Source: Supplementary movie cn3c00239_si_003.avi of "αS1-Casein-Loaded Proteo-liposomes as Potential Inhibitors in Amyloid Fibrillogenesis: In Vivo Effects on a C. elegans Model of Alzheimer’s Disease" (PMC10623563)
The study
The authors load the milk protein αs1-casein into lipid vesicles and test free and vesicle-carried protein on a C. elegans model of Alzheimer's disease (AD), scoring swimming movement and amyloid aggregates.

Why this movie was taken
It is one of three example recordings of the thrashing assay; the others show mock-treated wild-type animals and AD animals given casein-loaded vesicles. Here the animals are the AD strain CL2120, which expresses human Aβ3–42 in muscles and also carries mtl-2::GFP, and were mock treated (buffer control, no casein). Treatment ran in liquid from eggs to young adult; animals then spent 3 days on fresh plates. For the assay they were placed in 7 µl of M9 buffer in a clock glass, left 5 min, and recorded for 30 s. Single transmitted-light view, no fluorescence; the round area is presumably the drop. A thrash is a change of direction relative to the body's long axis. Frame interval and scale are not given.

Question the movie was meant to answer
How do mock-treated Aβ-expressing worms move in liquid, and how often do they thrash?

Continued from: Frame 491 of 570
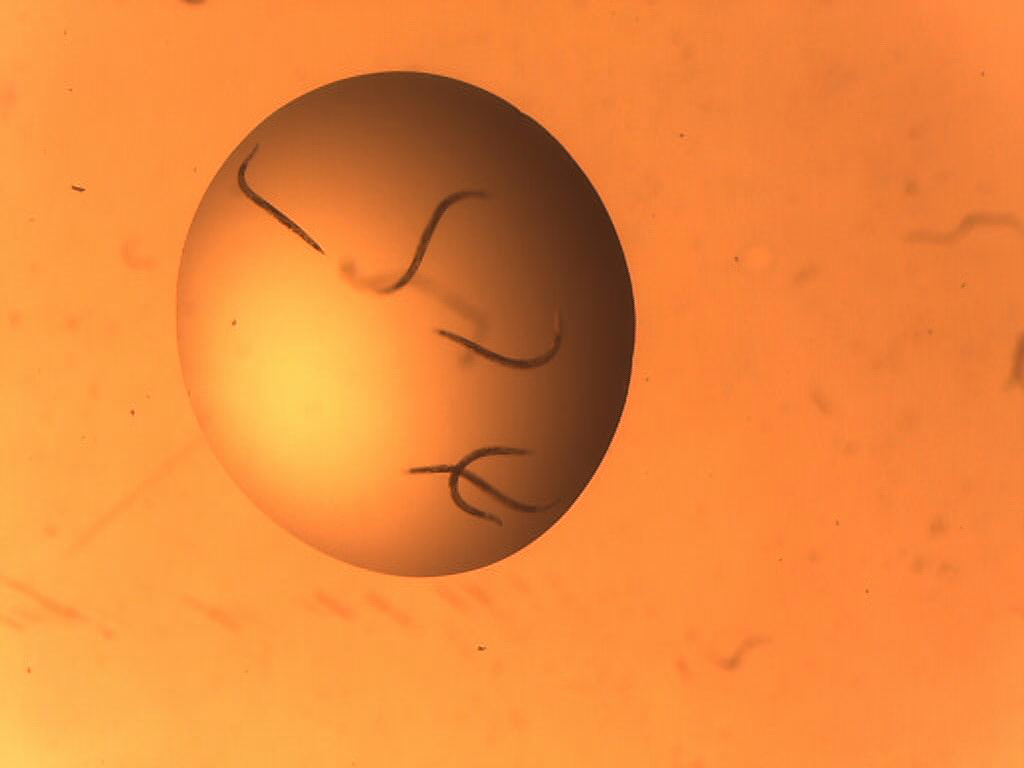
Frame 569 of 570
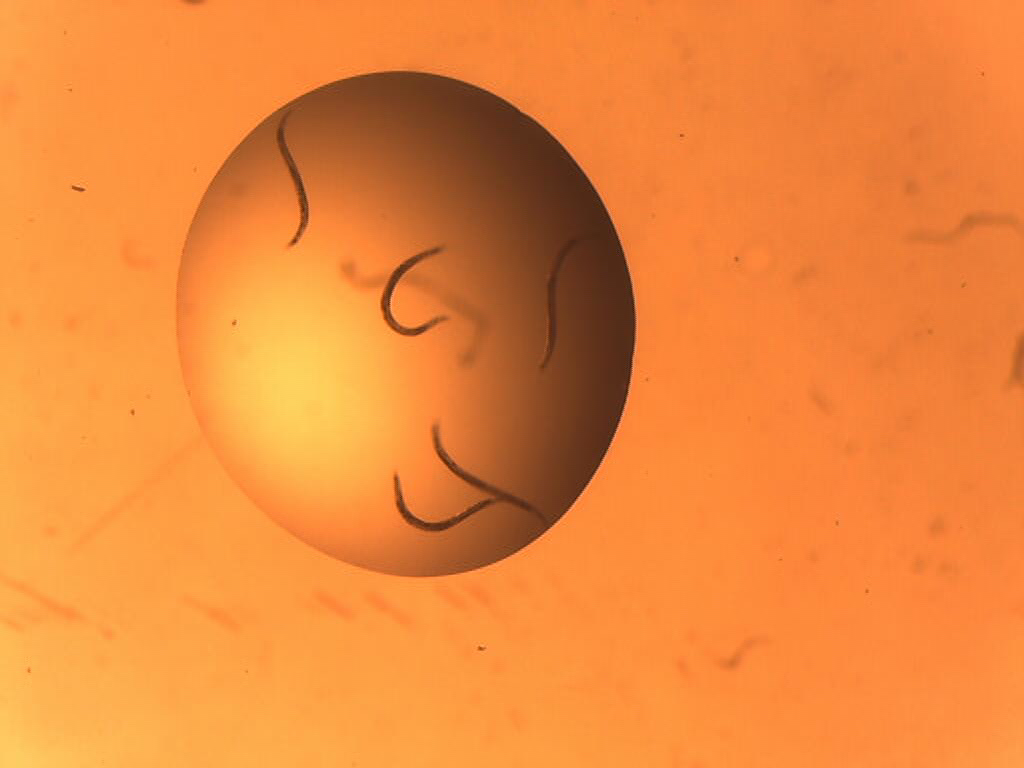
The Aβ-expressing worms reach the end of the recording still swimming, so no paralysis appears over what should be 30 s. The formerly upper worm, now central, passes from a C through an S of opposite sense and back to the C in about 15 frames. The formerly central worm, now on the dark side, also reverses twice in about 15, so both make roughly 2.5 thrashes per second.

The other three are less regular. The lowest worm takes about 18 to 20 frames per cycle, with a shallower opposite bend. Its partner makes only about one reversal in 20 frames while its lower end lies near the rim and the two bodies overlap. The edge worm has slowed: successive hooks begin about 25, 27 and 30 frames apart, and before the last one its opposite bend fades to a nearly straight body. It then holds the hook for about eight frames.

Confinement could cause this, since all three lie near the rim, but the dark-side worm keeps its beat within about a third of a body length of it. Local fatigue or slow Aβ-impaired relaxation therefore stays possible in the edge worm. Untreated disease here allows vigorous, two-sided thrashing, and the deficit relative to wild type is probably one of rate.

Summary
Swimming depends on motor neurons that excite body-wall muscle on one side while the opposite side relaxes, then swap. From other work, Aβ3–42 made in muscle forms amyloid and paralyses these worms increasingly with age [PMC3519830]. Times assume that 570 frames span 30 s. All five mock-treated Aβ worms made deep bends on both sides in the first seconds; the worm nearest the top reversed fully by frame 15, then tightened into a loop that opened by frame 32. Bends mostly started at one end and travelled along the body, as expected of head-to-tail waves. Swimming continued throughout. The lowest worm lapsed for one long cycle near 16 s and soon regained its pace. The central worm coiled into closed loops near frames 369 and 418, each for half a second or so, then resumed. Late on, it and the worm above it, having changed places, still cycled in about 15 frames, while the edge worm slowed. No worm became paralysed, and the group as a whole did not slow steadily.

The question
The movie answers this fairly well. Mock-treated Aβ worms swim with large, two-sided bends. Three or four of the worms cycle in about 15–18 frames when isolated, or 2.1–2.5 thrashes per second; the lowest worm averages 23–25 and the edge worm about 24, or 1.5–1.7, and coils, lapses and the edge worm's last strokes fall to about 1.2–1.3. The study's mock-treated wild-type recording gives cycles of about 9–11 of its 419 frames, or 2.5–3 per second if it too lasts 30 s. The Aβ worms therefore probably thrash more slowly, by a quarter to a half in many comparisons. This rests on one recording of each kind, assumed durations and incomplete tracks where worms overlap. Casein's effect is not tested here.

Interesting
1. Worms sharing one drop beat at different periods, about 15 to 25 frames. Each circuit probably sets its own pace, and Aβ burden may vary between animals. The difference is secure, its cause is not. Tracking single worms and then staining their aggregates would test this.

2. Lapses go with coils. The lowest worm's 32-frame cycle includes a near-loop, and the central worm's two coils stretch its cycles from about 15 to 23–26 frames. After its lapse the lowest worm's cycles vary between 21 and 26 frames without a gradual recovery. Wild-type worms coil too, so coiling alone is not a sign of Aβ; counting coils per minute in both strains would show whether Aβ makes them commoner.

3. The edge worm began as the left worm, cycling in about 22 frames in open liquid; at the rim it takes 24–25, and its last cycles lengthen to about 27 and 30. It also holds its hook for seven or eight frames, against four or five in the open. Confinement is likely, but fatigue or slow relaxation of Aβ-bearing muscle is possible. I am sure of the slowing, which spans only two cycles, and unsure of the cause. Comparing wild type and Aβ worms away from the rim, with muscle calcium imaging, would separate these.

